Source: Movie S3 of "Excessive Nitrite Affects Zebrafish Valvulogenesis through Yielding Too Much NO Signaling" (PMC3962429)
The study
The authors keep zebrafish embryos in water with different concentrations of sodium nitrite, or with the same amount of sodium chloride as a control, and examine the heart by live imaging, tissue sections and gene expression.

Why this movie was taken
It is the control, without nitrite, for a matching movie of nitrite-exposed embryos. It shows a live embryo at 108 h after fertilization (hpf). For live imaging, embryos were anaesthetised and mounted in 3% methyl cellulose under a dissecting microscope with a colour camera. Embryos were given phenylthiourea from 10 hpf to limit dark pigment. The view appears to be transmitted light with no fluorescent marker; the line is not stated for this movie, probably wild type. Single panel, 78 frames; no clock, scale bar or labels; frame interval and playback speed not given.

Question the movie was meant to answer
How does blood move between the two heart chambers, atrium and ventricle, in an embryo not exposed to nitrite?

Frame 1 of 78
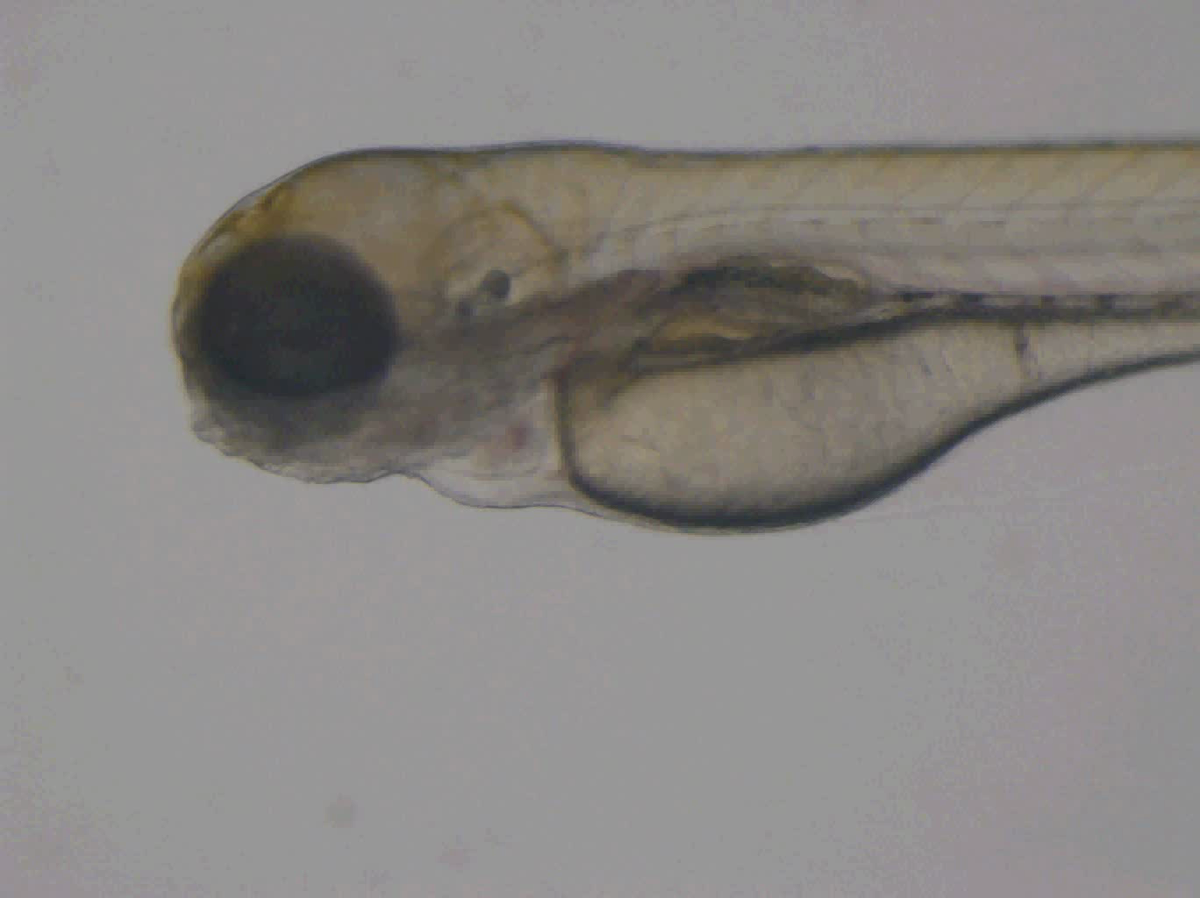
The heart of this 108 hpf zebrafish is a two-chambered pump in the pericardial cavity, between the jaw and the front of the yolk. Venous blood normally enters the atrium through the sinus venosus; atrial contraction pushes it across the atrioventricular (AV) canal into the ventricle, which ejects it through the outflow tract toward the gill arches. Pacemaker cells at the inflow start each beat, and conduction slows at the AV canal, so the atrium empties before the ventricle contracts. From other work, AV leaflets first form at about 72 hpf (PMC8794269), and by 96 hpf wild-type hearts have at least one well-developed leaflet (PMC2773122), so a working valve is expected here. This nitrite-free control tests that one-way transfer, giving a baseline for nitrite-exposed siblings.

Haemoglobin in the red cells provides the contrast. Blood is concentrated in a compact patch on the yolk-facing side of the heart, probably in the atrium or near the AV canal, with a paler blush toward the jaw and belly, probably the ventricle. Blood along the upper front edge of the yolk fits venous return to the inflow. The pericardial cavity is not grossly swollen, so there is no obvious oedema. One frame cannot give the phase of the beat, the flow direction or the valve's competence.

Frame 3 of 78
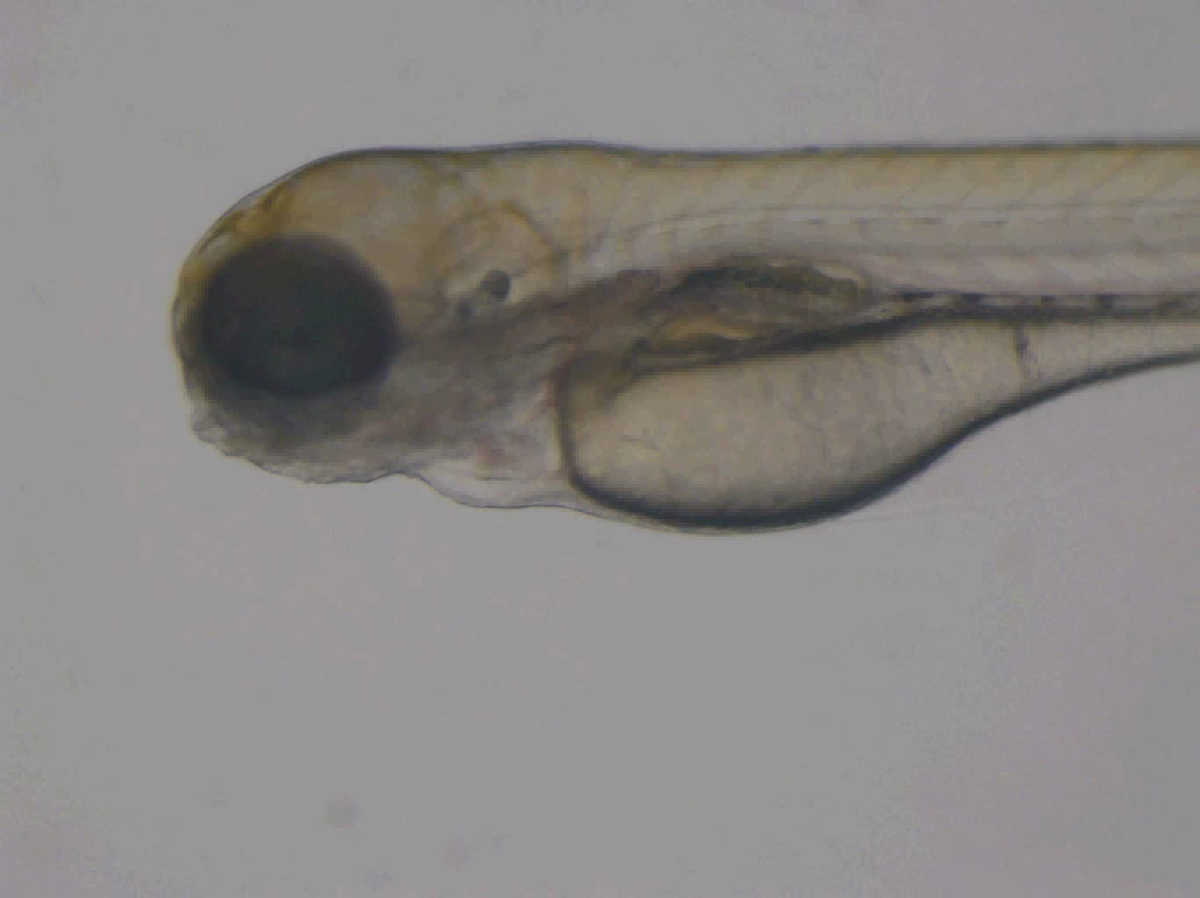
The atrium has probably just emptied into the ventricle. Haemoglobin-rich blood that was packed in the yolk-facing part of the heart at the start shifts toward the jaw and belly by the next frame, forming a dense pool where the paler ventricular blush had been. The old site clears as the new one fills, as expected when atrial contraction drives blood through the AV canal into a relaxed ventricle.

By the current frame the ventricular pool is fainter and more drawn out, so the ventricle may be starting to eject, though blood leaving through the outflow tract cannot be made out. Meanwhile blood is more evident along the upper front edge of the yolk and toward the heart, probably venous return gathering at the inflow to refill the atrium.

No blood visibly returns to the emptied site, but ventricular contraction is not clearly complete, so valve competence remains untested. The unknown frame interval also leaves open that these frames skip part of a beat.

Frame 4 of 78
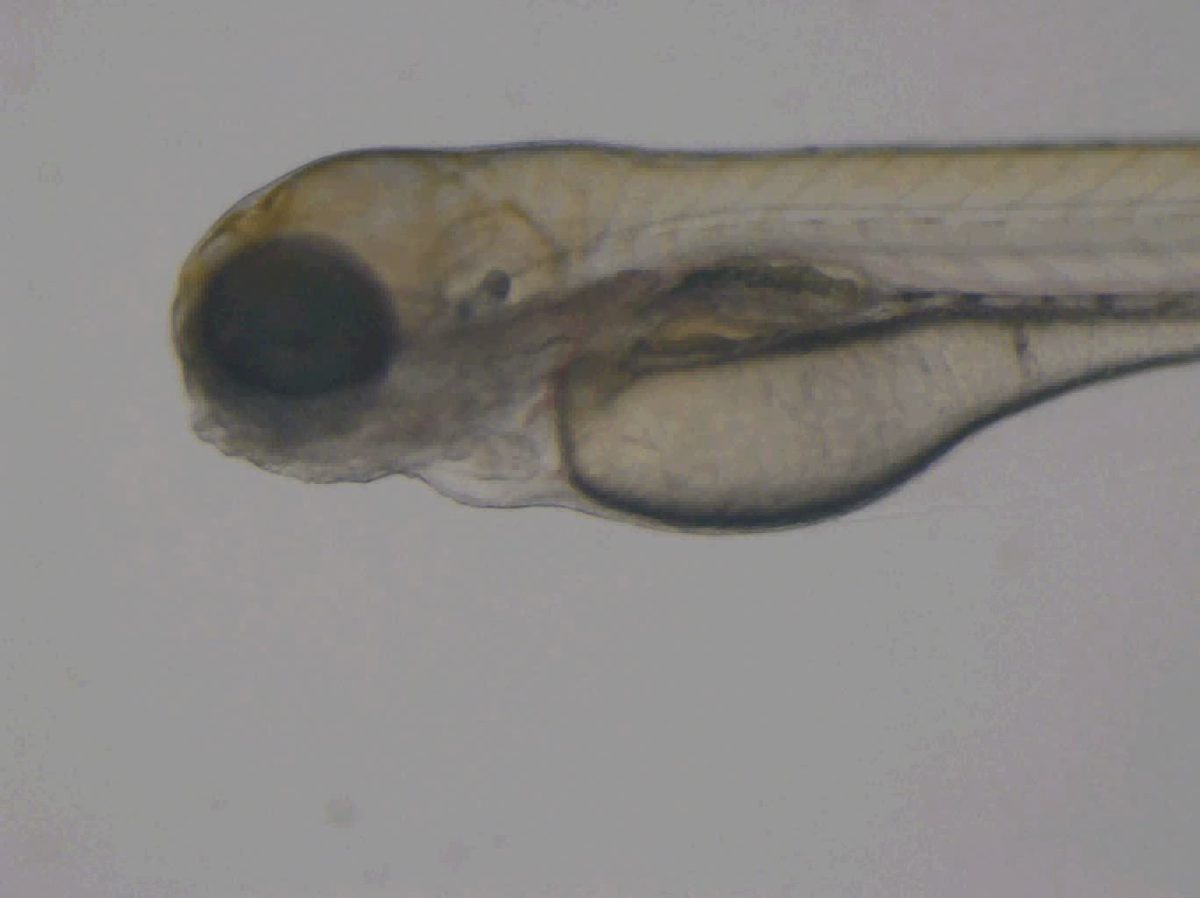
The ventricle has now emptied, completing the ejection that seemed to be starting one frame ago. The haemoglobin-rich pool on the jaw and belly side is gone, leaving only a pale, faintly tan chamber, so the ventricular myocardium has probably squeezed nearly all its red cells into the outflow tract. The exit itself stays hidden against the dense tissue under the jaw.

Blood does not reappear as a dense patch at the emptied yolk-facing site, which is what a closed AV canal would give, although a small leak would be missed at this resolution.

Meanwhile a red streak lengthens obliquely from the upper front edge of the yolk toward the heart. Because it is continuous with the blood along the yolk, it is more likely venous return entering the sinus venosus and relaxing atrium than blood pushed back from the ventricle, though a still frame cannot show its direction. Atrial filling overlapping ventricular emptying is the normal alternation of the two chambers.

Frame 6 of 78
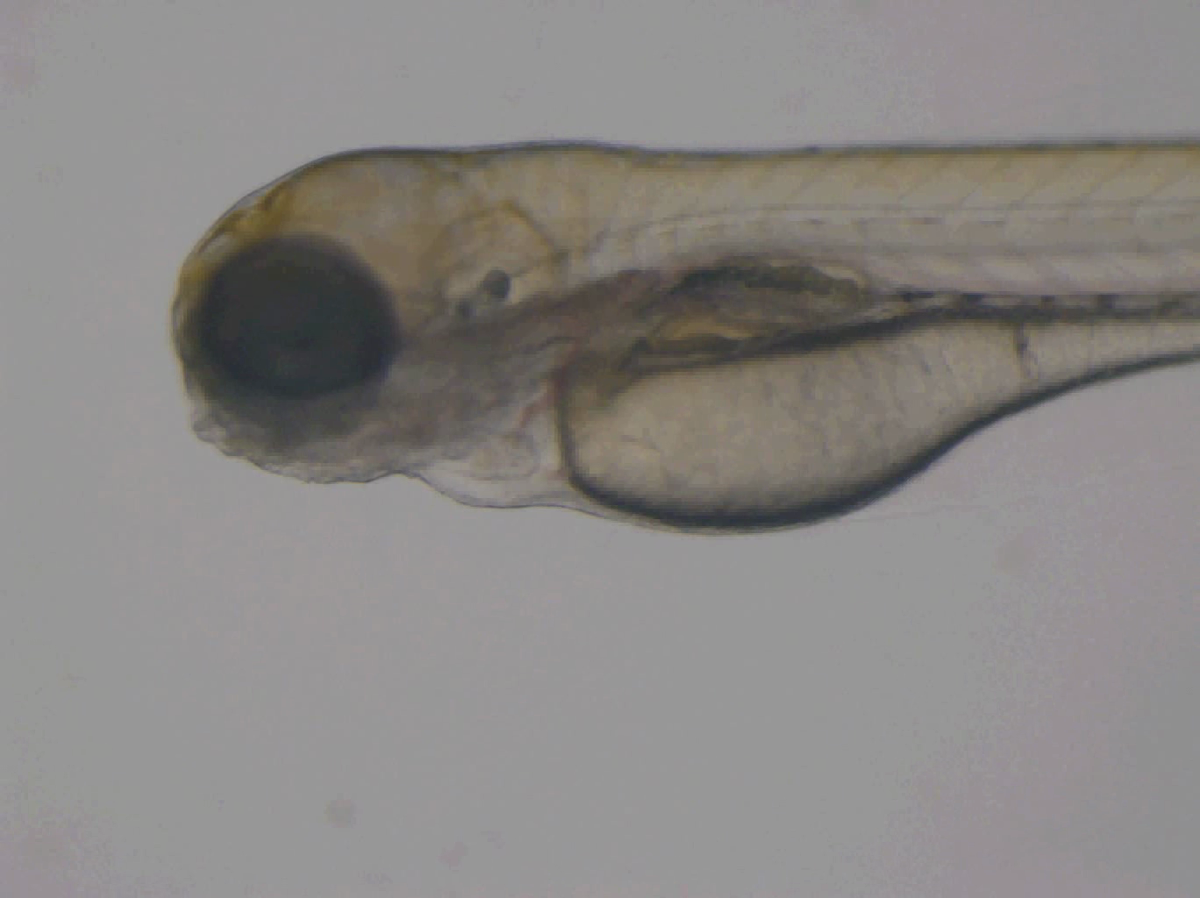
The atrium is probably in its filling phase while the ventricle stays nearly empty. The narrow column of haemoglobin-rich blood leaving the upper front edge of the yolk becomes more distinct and reaches slightly farther toward the heart, ending just above the rounded ventricle, whose interior remains pale with only a faint tan blush. The column stays continuous with blood along the yolk, so it probably marks venous return through the sinus venosus into the relaxing atrium, although the atrial wall cannot be traced.

The column began to appear while the ventricular pool was still fading, so timing alone does not exclude a backward leak. Its position is better evidence against substantial regurgitation: it extends from the yolk end and stayed separate from the fading pool, and it keeps strengthening after the ventricle has paled, when few red cells remain there to supply it. A small backward leak could still be missed.

No dense ventricular pool forms as the inflow column advances. In adolescent and adult zebrafish, most ventricular filling occurs during atrial contraction (PMC5278526); if that also holds at this age, the heart is probably waiting for the next atrial beat, which is not yet visible.

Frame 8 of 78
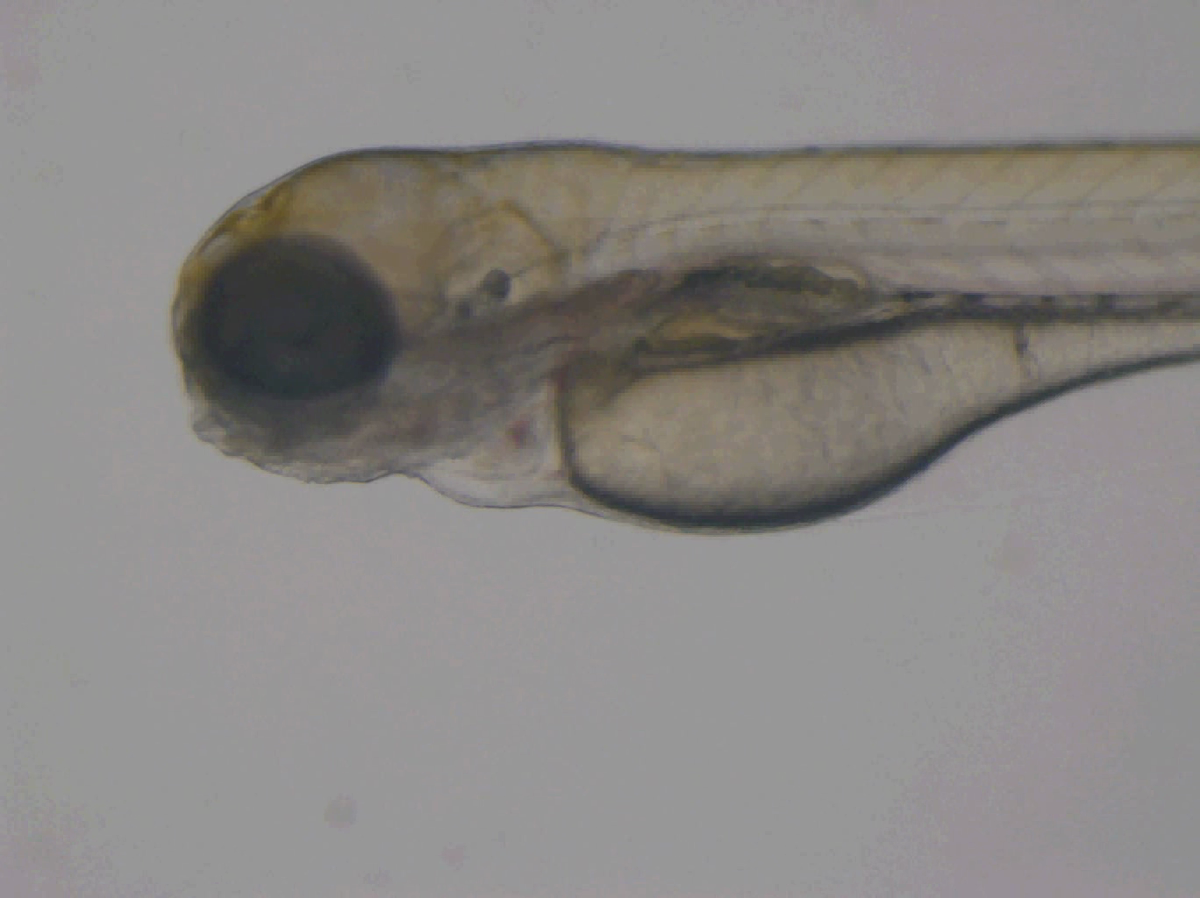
The atrium has probably begun to contract, gathering its incoming blood next to the AV canal for delivery to the ventricle. The haemoglobin-rich column first reddens along its length, then clears between yolk and heart as a compact patch appears at its heart-facing end. This order supports movement toward the heart and strengthens the reading of the column as inflow rather than regurgitation. A contraction wave starting at the inflow would empty that end first and push red cells toward the canal, although the atrial wall is still not resolved.

Blood remains at the upper front edge of the yolk, probably venous blood waiting behind the inflow. The ventricle is still mostly pale, with only a faint blush beside the patch, so the main transfer has not visibly happened.

The patch resembles the one at the start of the movie, suggesting a full cycle of about seven frames, unless sampling has skipped beats.

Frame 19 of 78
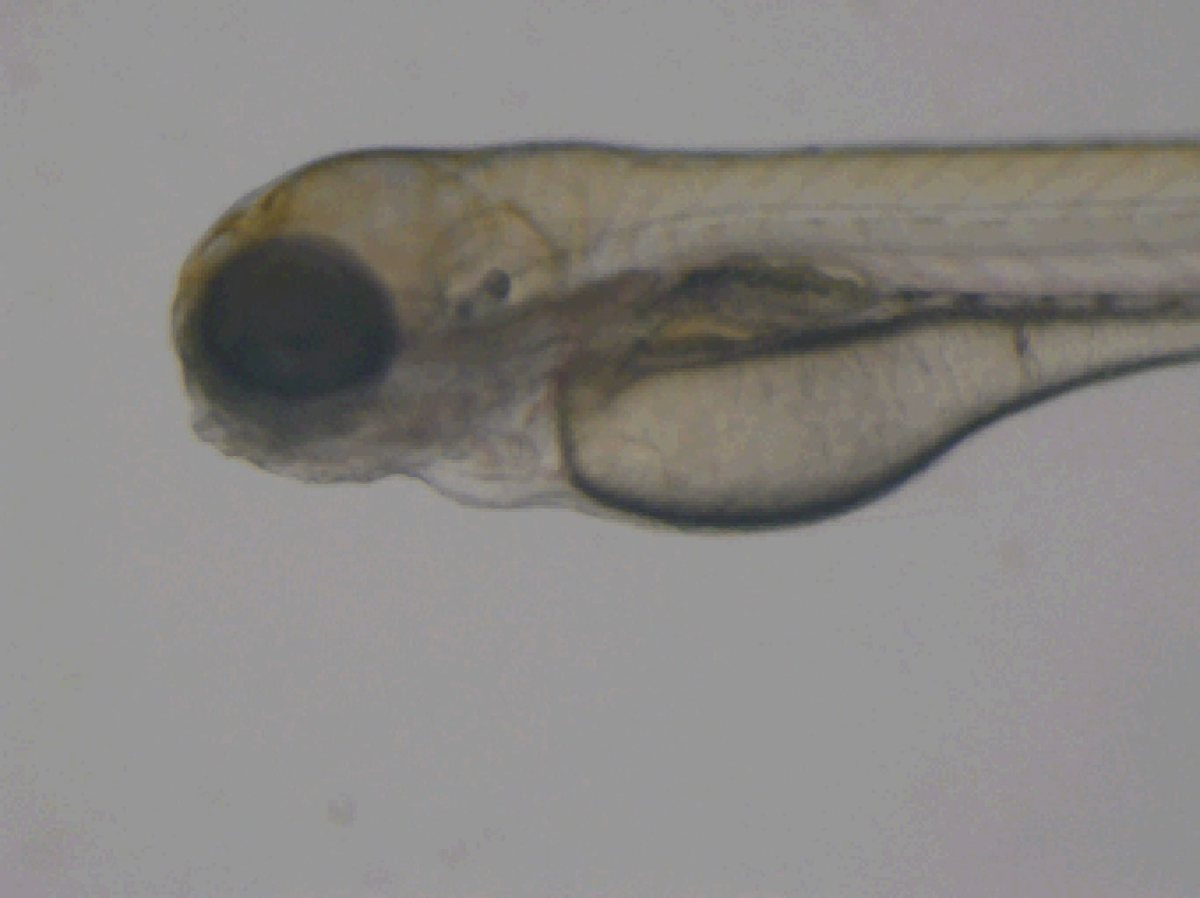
The heart repeats its one-way sequence over two beats, so the transfer seen earlier is reproducible. In each, venous blood advances from the front of the yolk as a narrow column. The column clears from its yolk end as haemoglobin gathers in a compact patch, probably in the contracting atrium beside the AV canal. The patch lasts a single distinct frame: it seems to persist for two (frames 15 and 16) only because one image is repeated. A broader ventricular pool replaces it by the next frame. That pool fades over the next two frames, leaving the chamber pale now as a new column starts from the yolk.

Atrial filling takes most of the cycle, while the transfer is abrupt, as expected if atrial contraction drives it. As the ventricular pool fades, no dense patch returns to the atrial side, so there is no sign of gross regurgitation, and the AV canal probably closes well, though leaflets and small leaks are unresolved. The patch recurs after seven distinct frames, supporting the earlier cycle estimate but not giving a heart rate.

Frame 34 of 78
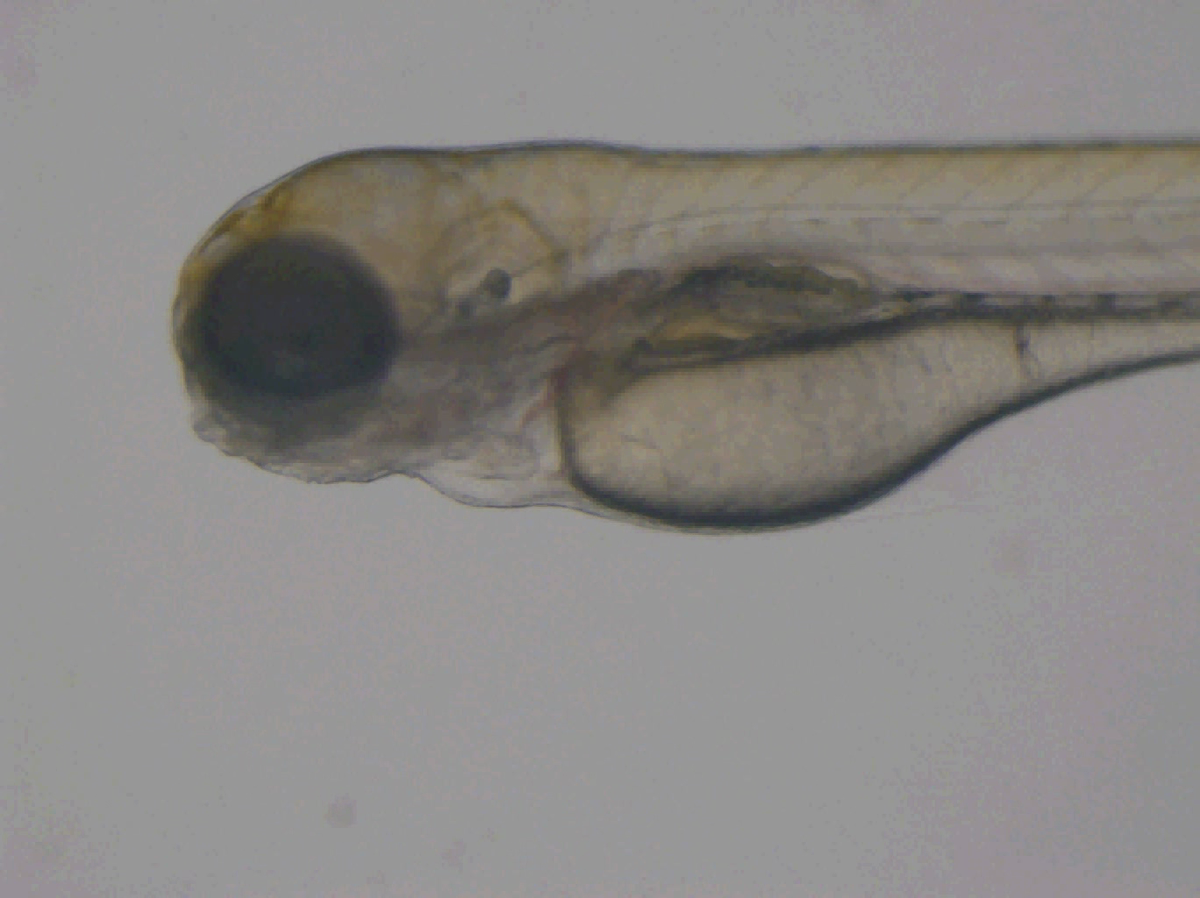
The heart keeps the same one-way sequence about two apparent cycles later, and the ventricle is again empty while venous blood returns. The haemoglobin-rich column from the front of the yolk reaches slightly farther toward the heart than before, so the atrium is probably a little further into filling at a similar phase.

In the latest beat the column gives way to a compact patch, probably at the AV canal, lasting one frame. The larger ventricular pool then appears by the next frame, stays dense for two distinct frames and fades in one more; it seems to last longer only because one image is repeated (frames 31 and 32). The ventricle therefore holds dense blood for about two of the seven distinct frames of a beat. Inflow returns as the last of the pool fades, so atrial filling still takes most of the cycle.

As the pool fades, no compact patch reappears on the atrial side, and the column regrows from the yolk end. That is further evidence against gross regurgitation, though small leaks could be missed. The pericardial cavity remains unswollen, and no progressive change in pumping is visible.

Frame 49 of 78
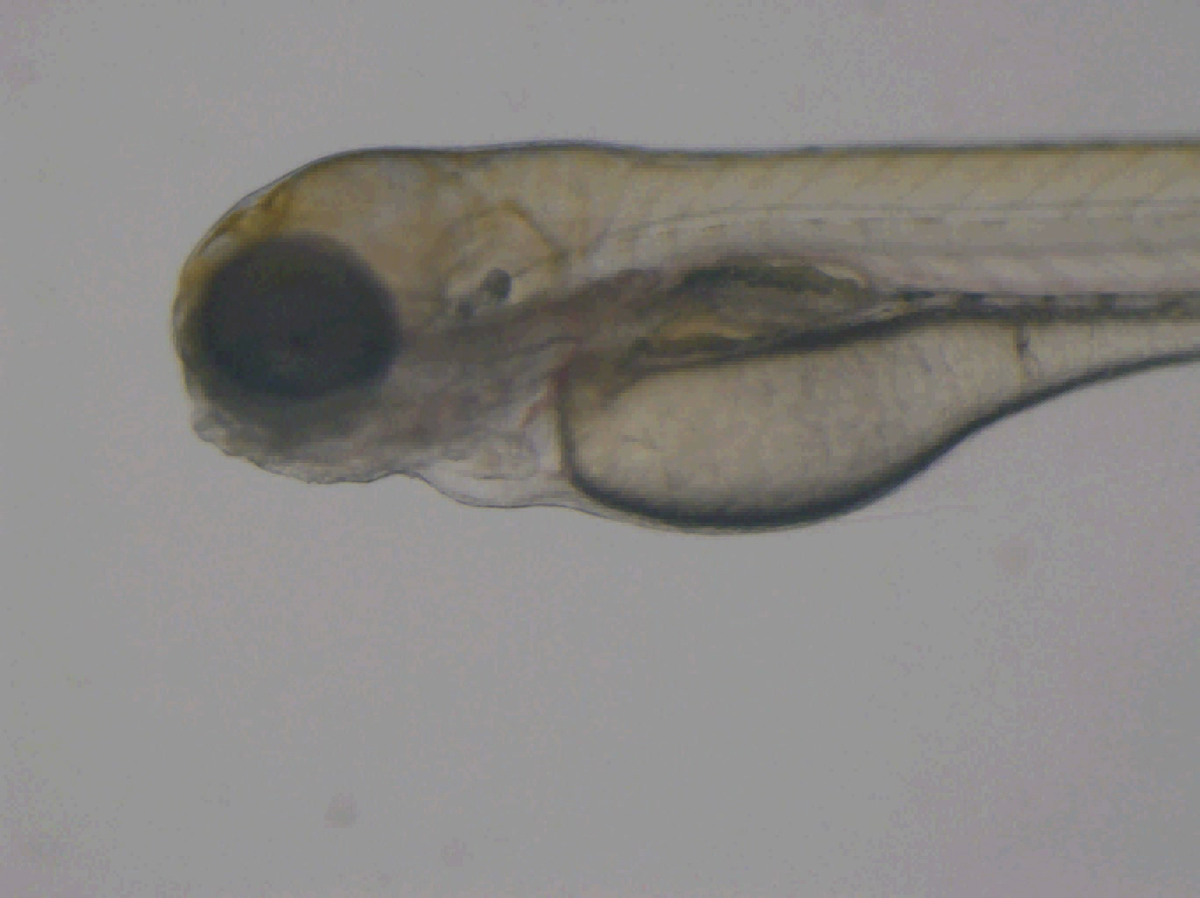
The heart keeps a regular one-to-one beat, with each visible atrial emptying followed by ventricular filling and then ejection. In the latest beat, the venous column reaches toward the heart, then clears as haemoglobin gathers for one frame in a compact patch beside the AV canal. A larger ventricular pool replaces it by the next frame, lasts about two frames and largely clears in one more. The ventricle is now pale again while the inflow column re-forms.

This phase closely matches those seen at frames 19 and 34. Leaving out repeated images, these are 28 and 14 distinct frames earlier, so the apparent cycle is about seven distinct frames and the pacemaker rhythm looks steady. No patch is seen without a following pool, which argues against AV block, although coarse sampling could hide skipped beats.

As the ventricle empties, the compact atrial-side patch does not return, which again argues against gross regurgitation. The column's reach and the unswollen pericardial cavity are much as before, so there is no sign of blood backing up. Small leaks remain undetectable.

